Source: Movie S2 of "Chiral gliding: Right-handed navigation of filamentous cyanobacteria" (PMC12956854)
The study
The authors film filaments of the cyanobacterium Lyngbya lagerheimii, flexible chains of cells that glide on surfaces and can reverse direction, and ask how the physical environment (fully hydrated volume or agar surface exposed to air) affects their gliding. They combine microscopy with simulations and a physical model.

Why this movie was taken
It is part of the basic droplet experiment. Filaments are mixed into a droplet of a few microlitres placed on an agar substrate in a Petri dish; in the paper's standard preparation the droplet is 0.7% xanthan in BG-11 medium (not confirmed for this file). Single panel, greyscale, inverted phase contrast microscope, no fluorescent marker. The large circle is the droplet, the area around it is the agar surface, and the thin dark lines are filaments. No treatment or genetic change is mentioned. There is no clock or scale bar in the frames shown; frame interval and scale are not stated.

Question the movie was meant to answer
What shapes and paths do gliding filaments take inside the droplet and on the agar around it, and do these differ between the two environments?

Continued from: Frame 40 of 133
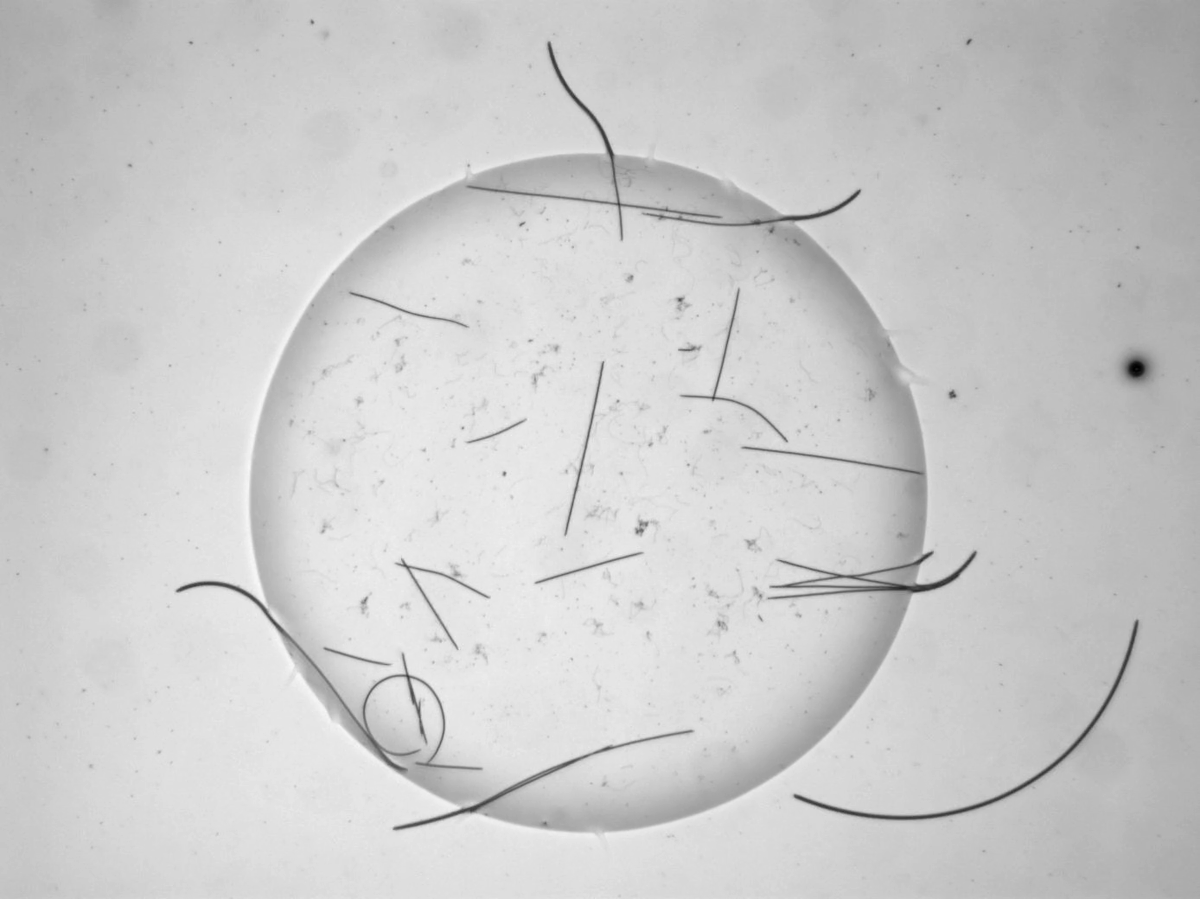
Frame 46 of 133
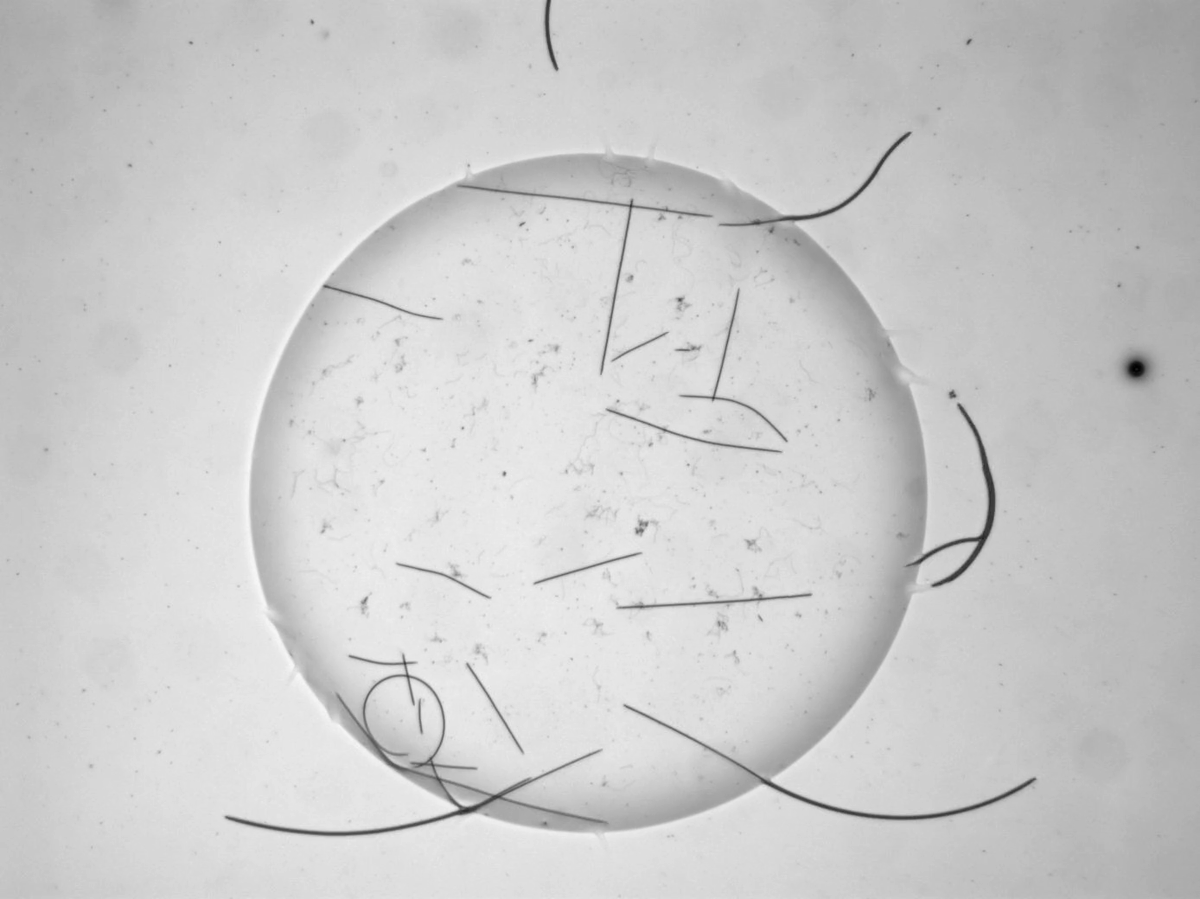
The droplet's edge is behaving like a one-way barrier, resisting filaments that leave more than those that return. The far-right filament comes home on its clockwise arc and crosses inward without slowing, straightening inside. By contrast, an outbound right-hand filament stalls at the rim, then reverses and glides away, while a short upper-left one stops at the edge. Surface tension would produce this asymmetry by opposing a tip that pushes out and drawing it back in. Once across, filaments can keep going: the long upper one leaves the droplet and most of it passes out of view.

Reversals also weaken the simple turning rule. Of the right-hand trio, one continues inward and straight, but two have reversed and head out counterclockwise along the arc they came by. The filament that had just poked out beside them glides across the agar into their flank and turns along it, so the bundle again holds three. The upper-right returner reverses too, first bending counterclockwise along its old arc, then clockwise as its tip advances. Probably they retrace wetted tracks, which override the clockwise bias until the track is left behind.

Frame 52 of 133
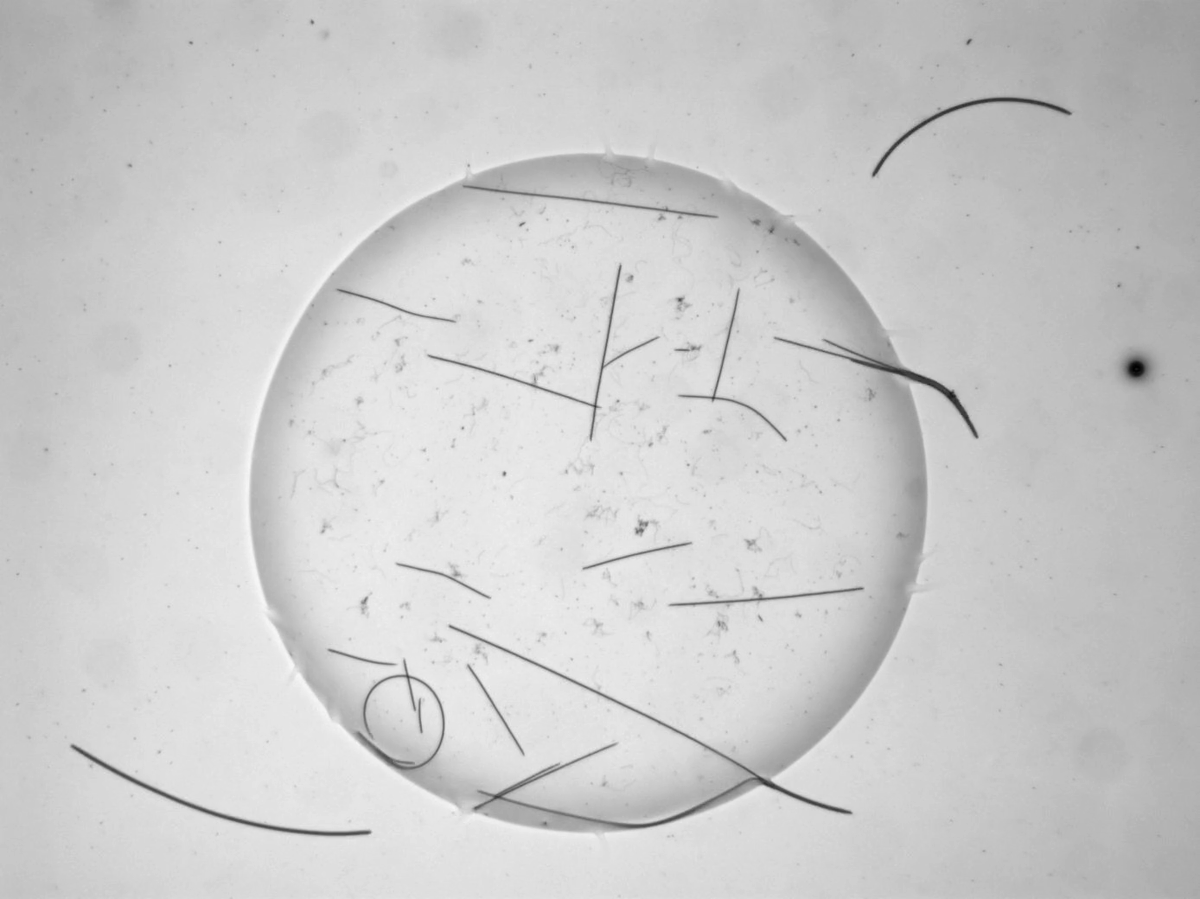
Retraced paths can steer filaments against the clockwise bias. The right-hand bundle glides counterclockwise back along its earlier arc and re-enters at the old exit without slowing, consistent with a wetted track and a margin that favours entry. In liquid it fans into three, the two that had reversed and the one that joined them on the agar. The upper-right filament, now clear of its old track, has lost its S-shape and forms a clean clockwise arc, and the lower-left leaver also curves clockwise.

Approach angle seems to decide what the edge does. A long bottom filament meeting it obliquely bends and slides along the rim counterclockwise at nearly full speed, so the margin can guide as well as stop. The upright filament at the top meets it almost head-on and reverses without exiting, while the short upper-left one backs off after its stall. Contact may promote reversal, but it is not required: a long filament well inside, toward the lower right, also reverses. The interior coil has begun to move again, its tail withdrawing around the loop.

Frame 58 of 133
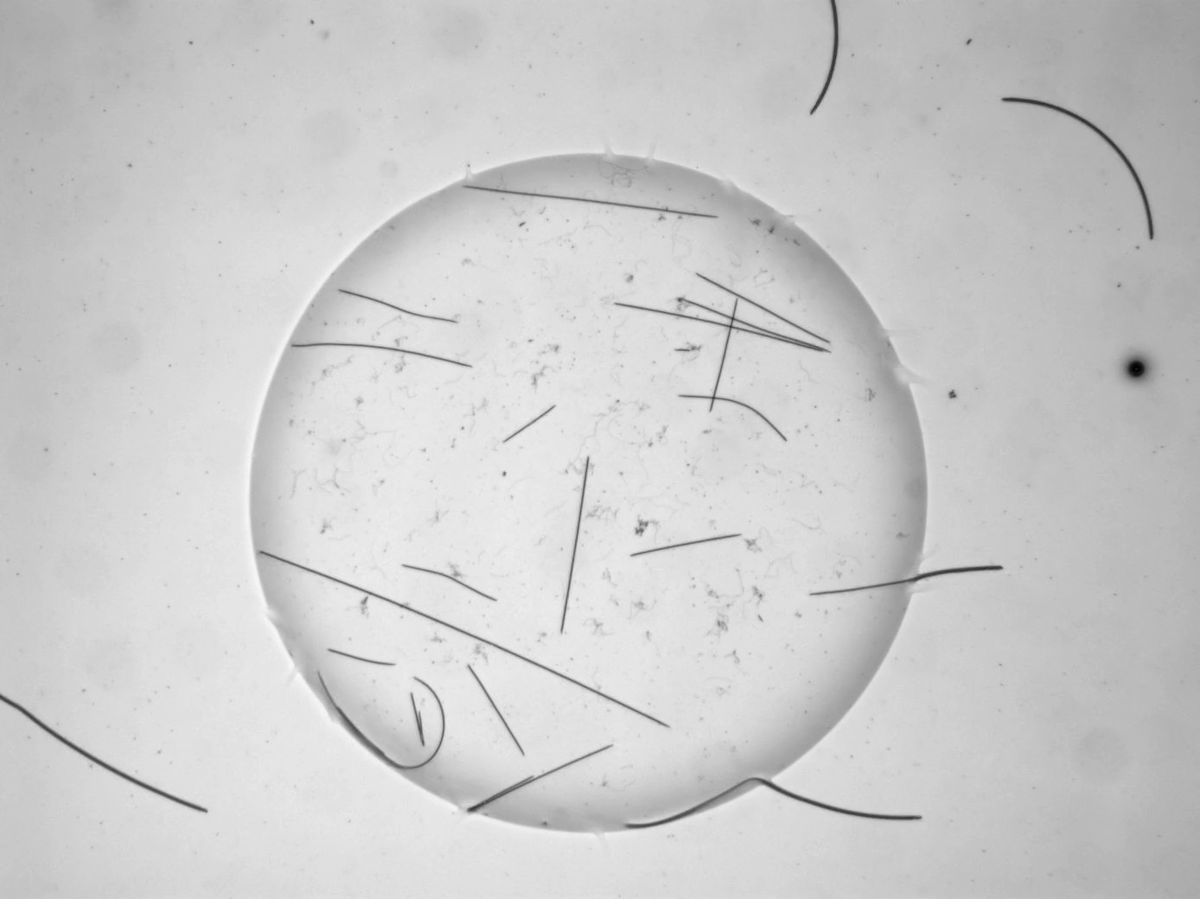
Liquid surroundings are again freeing filaments from their agar shapes. The right-hand trio is now wholly inside, straight and fanning apart along its length, and the long bottom filament, which also had an agar section, slides inward without slowing and straightens. A straight filament leaving at the right halves its speed at the margin, then partly recovers outside, so resistance remains mainly outward.

The rim-guided bottom filament shows the exception: it bends sharply at the returning filament's crossing and exits at unchanged speed. It curves counterclockwise, probably because it follows the other's wetted track in reverse.

Untethered filaments on agar still turn clockwise. The upper-right one continues its arc, and another enters the view from above, curving toward the droplet, probably the long upper leaver coming back.

The interior coil, held still earlier, is gliding again: its tail withdraws round the loop while its front follows the rim. Its coil was therefore a stored path, not a fixed shape.

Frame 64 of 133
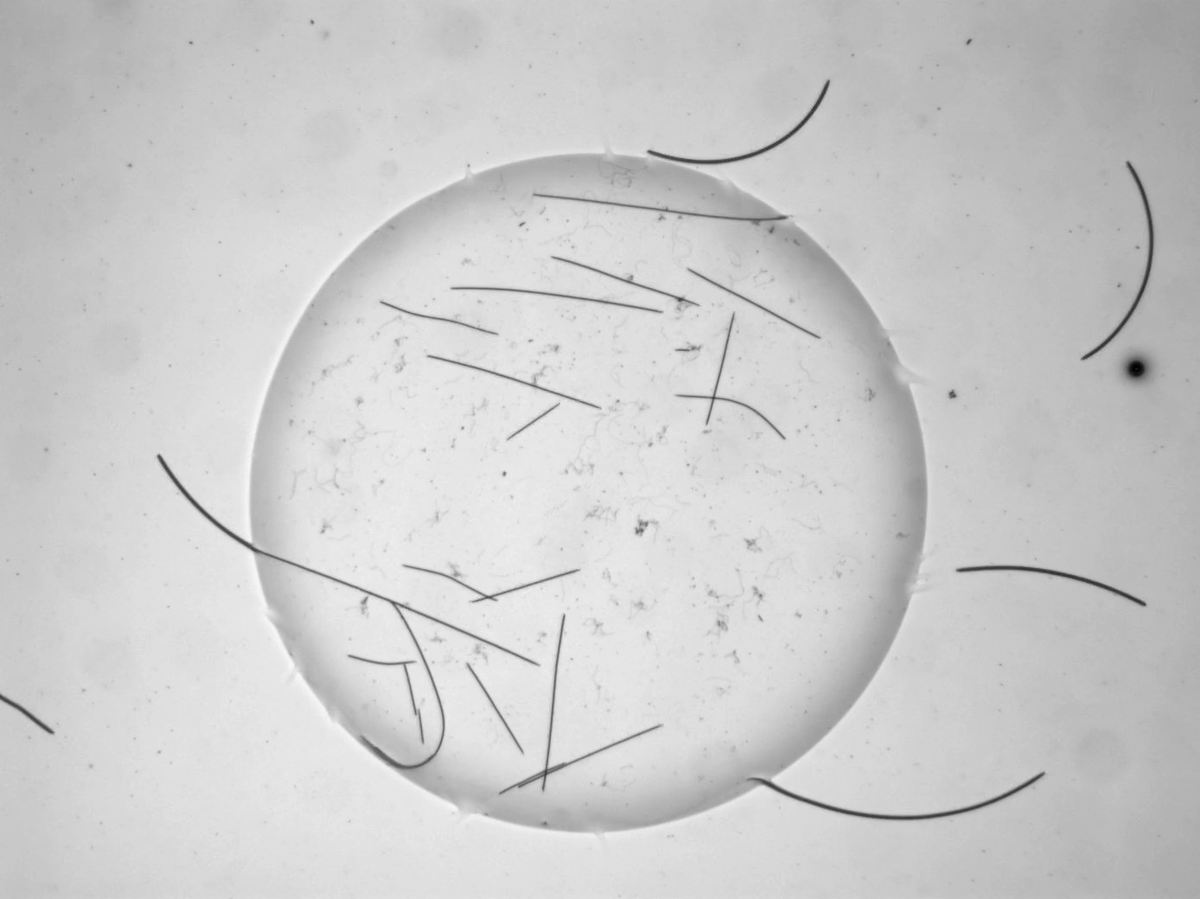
Filaments glide only modestly slower on the agar than in the droplet, so what the agar mainly changes is direction. The long filament crossing the left rim shows both within one body: straight inside, it loses about 30% of its pace as its tip emerges and keeps that slower pace while bending clockwise. Such a lasting drop fits extra drag on the thin film in addition to any brief resistance at the margin. Short and long filaments inside cover similar distances, as expected if thrust and drag both scale with length; in another gliding cyanobacterium mean speed is likewise independent of length (PMC12286601). The right-hand leaver, now fully out, also curves clockwise, as do both upper-right filaments, one of which reaches the top rim. The bottom leaver still turns counterclockwise, along the path by which the far-right filament came in.

Direction is set filament by filament. In the former right-hand trio, two glide on while one nearly stops. Two on the left start inward after a pause; the one at the rim has probably reversed. The coiled filament clearly reverses, and its new front leaves the tight loop on a straighter course, so liquid does not bind it to its old path.

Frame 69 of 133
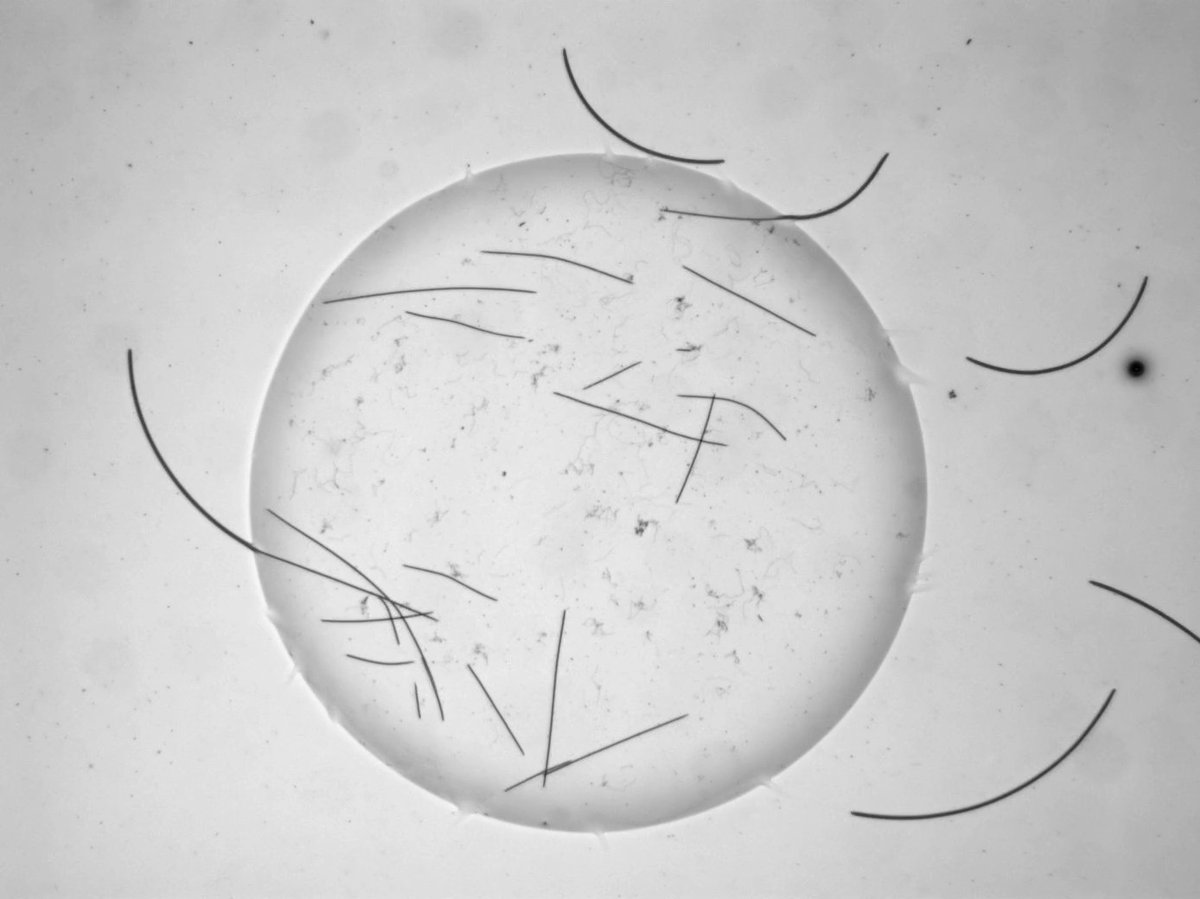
Approach angle is again shaping what the droplet's edge does to a filament. The upper-right returner meets the top rim almost tangentially, slides past and curves clockwise away over the agar, so the margin's inward pull evidently cannot capture a grazing filament. By contrast, the upright filament near the bottom glides head-on into the rim, stalls, then backs away, a reversal that edge contact may have prompted.

Resistance to leaving shows at the upper right, where a long filament crosses slowly and nearly doubles its speed once its tip is well out. It bends counterclockwise, as the bottom leaver still does, and both run on paths that earlier filaments had laid. So the counterclockwise turns probably show wetted or slimed tracks overriding the clockwise bias; filaments on uncrossed agar at the left, right and far right still obey it.

In liquid, a short filament crosses a longer one without either turning, unlike the grouping on agar. The former coil has drawn out of its loop into a gentle curve, its front nearing the left rim, and one paused member of the trio has resumed gliding.

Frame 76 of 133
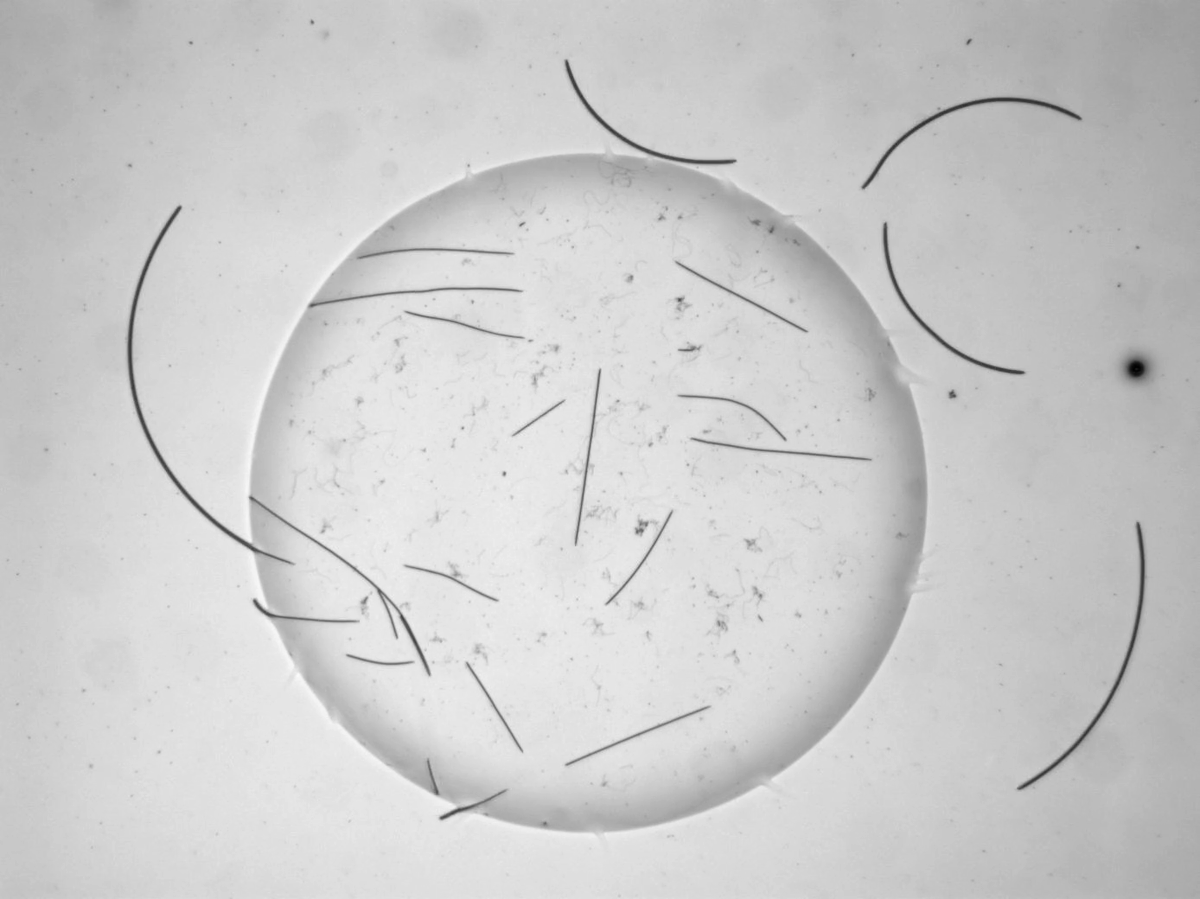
Earlier paths now steer filaments in either direction on the agar. The upper-right leaver first bends counterclockwise, then swings clockwise into a brief S-shape, and every part of that S lies on the path its predecessor took out of the droplet. The bottom leaver, turning counterclockwise far from the edge, likewise stays on the far-right filament's old route. A wetted or slimed track is the likely guide in both, so these turns say little about a filament's own bias. Where the agar is uncrossed the bias is plain: the left-hand filament, now almost wholly out, keeps turning clockwise, and the right-hand returner curves past the droplet without touching it.

Reversal also happens on agar: the top filament continues away, then stops and slides back along the same arc to near its starting position, again favouring retraced tracks.

The edge still resists exit. The former coil's tip reaches the left rim and stays there, whereas a shorter neighbour slows, emerges and bends sharply clockwise. In liquid, the upright filament that reversed at the bottom glides steadily inward and stays nearly straight.

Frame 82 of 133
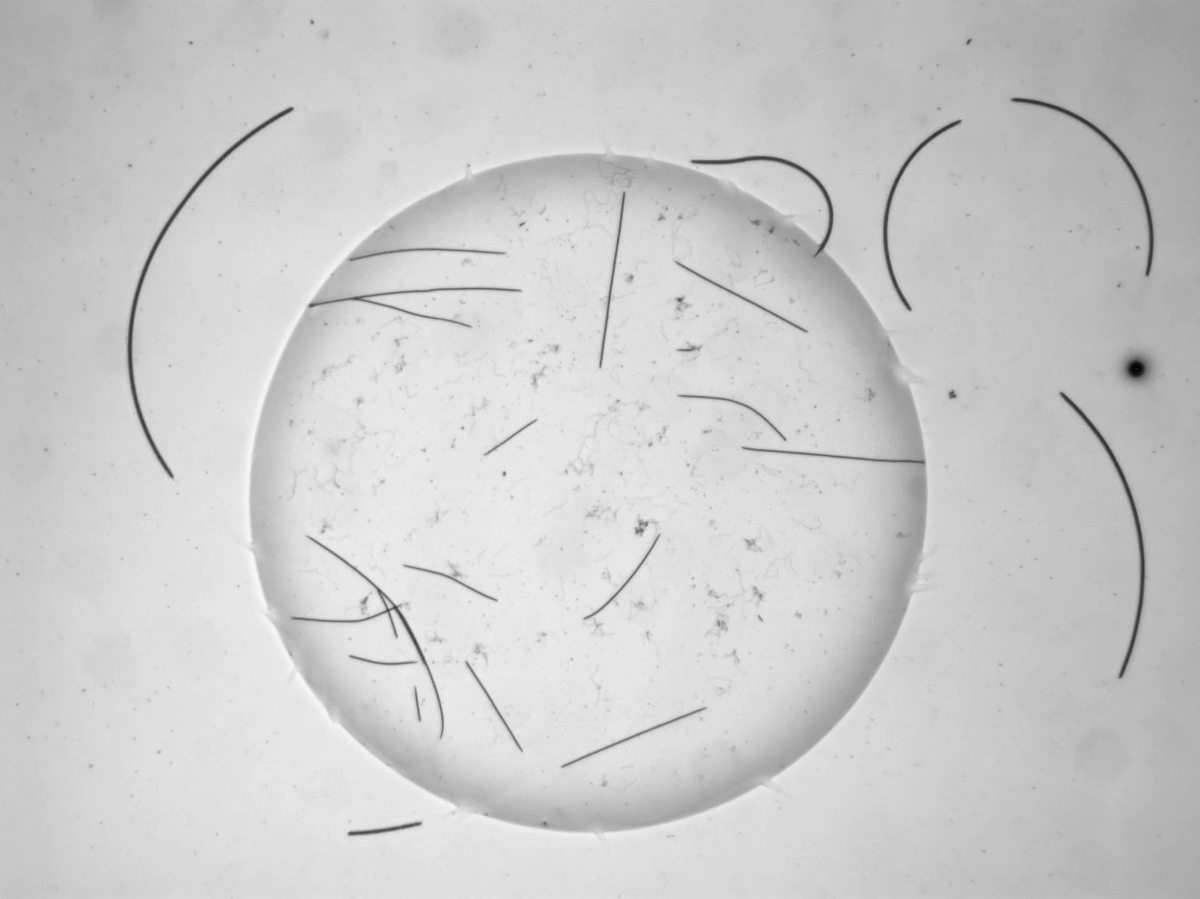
Filaments on the agar again seem to combine track memory with a clockwise bias. The top filament slides counterclockwise back along its old arc, then its leading end leaves that arc and turns clockwise, forming a tight S whose tip crosses into the droplet without stalling. Both upper-right filaments turn clockwise: the follower runs exactly on the leader's first lap, while the leader closes its circle a little inside its own earlier path. So the leader's turning is probably its own bias, and the follower's may simply be the track. The bottom leaver still turns counterclockwise and now heads toward the droplet's right side, retracing the far-right filament's old route in reverse.

The edge still opposes exit. A right-hand filament glides steadily until its tip meets the rim head-on, then stalls. At the left, the former coil and its hooked neighbour both retreat, the latter losing its agar bend in liquid. Another backs off briefly and returns to the rim, so reversals can come in quick succession. A short bottom filament does escape completely.

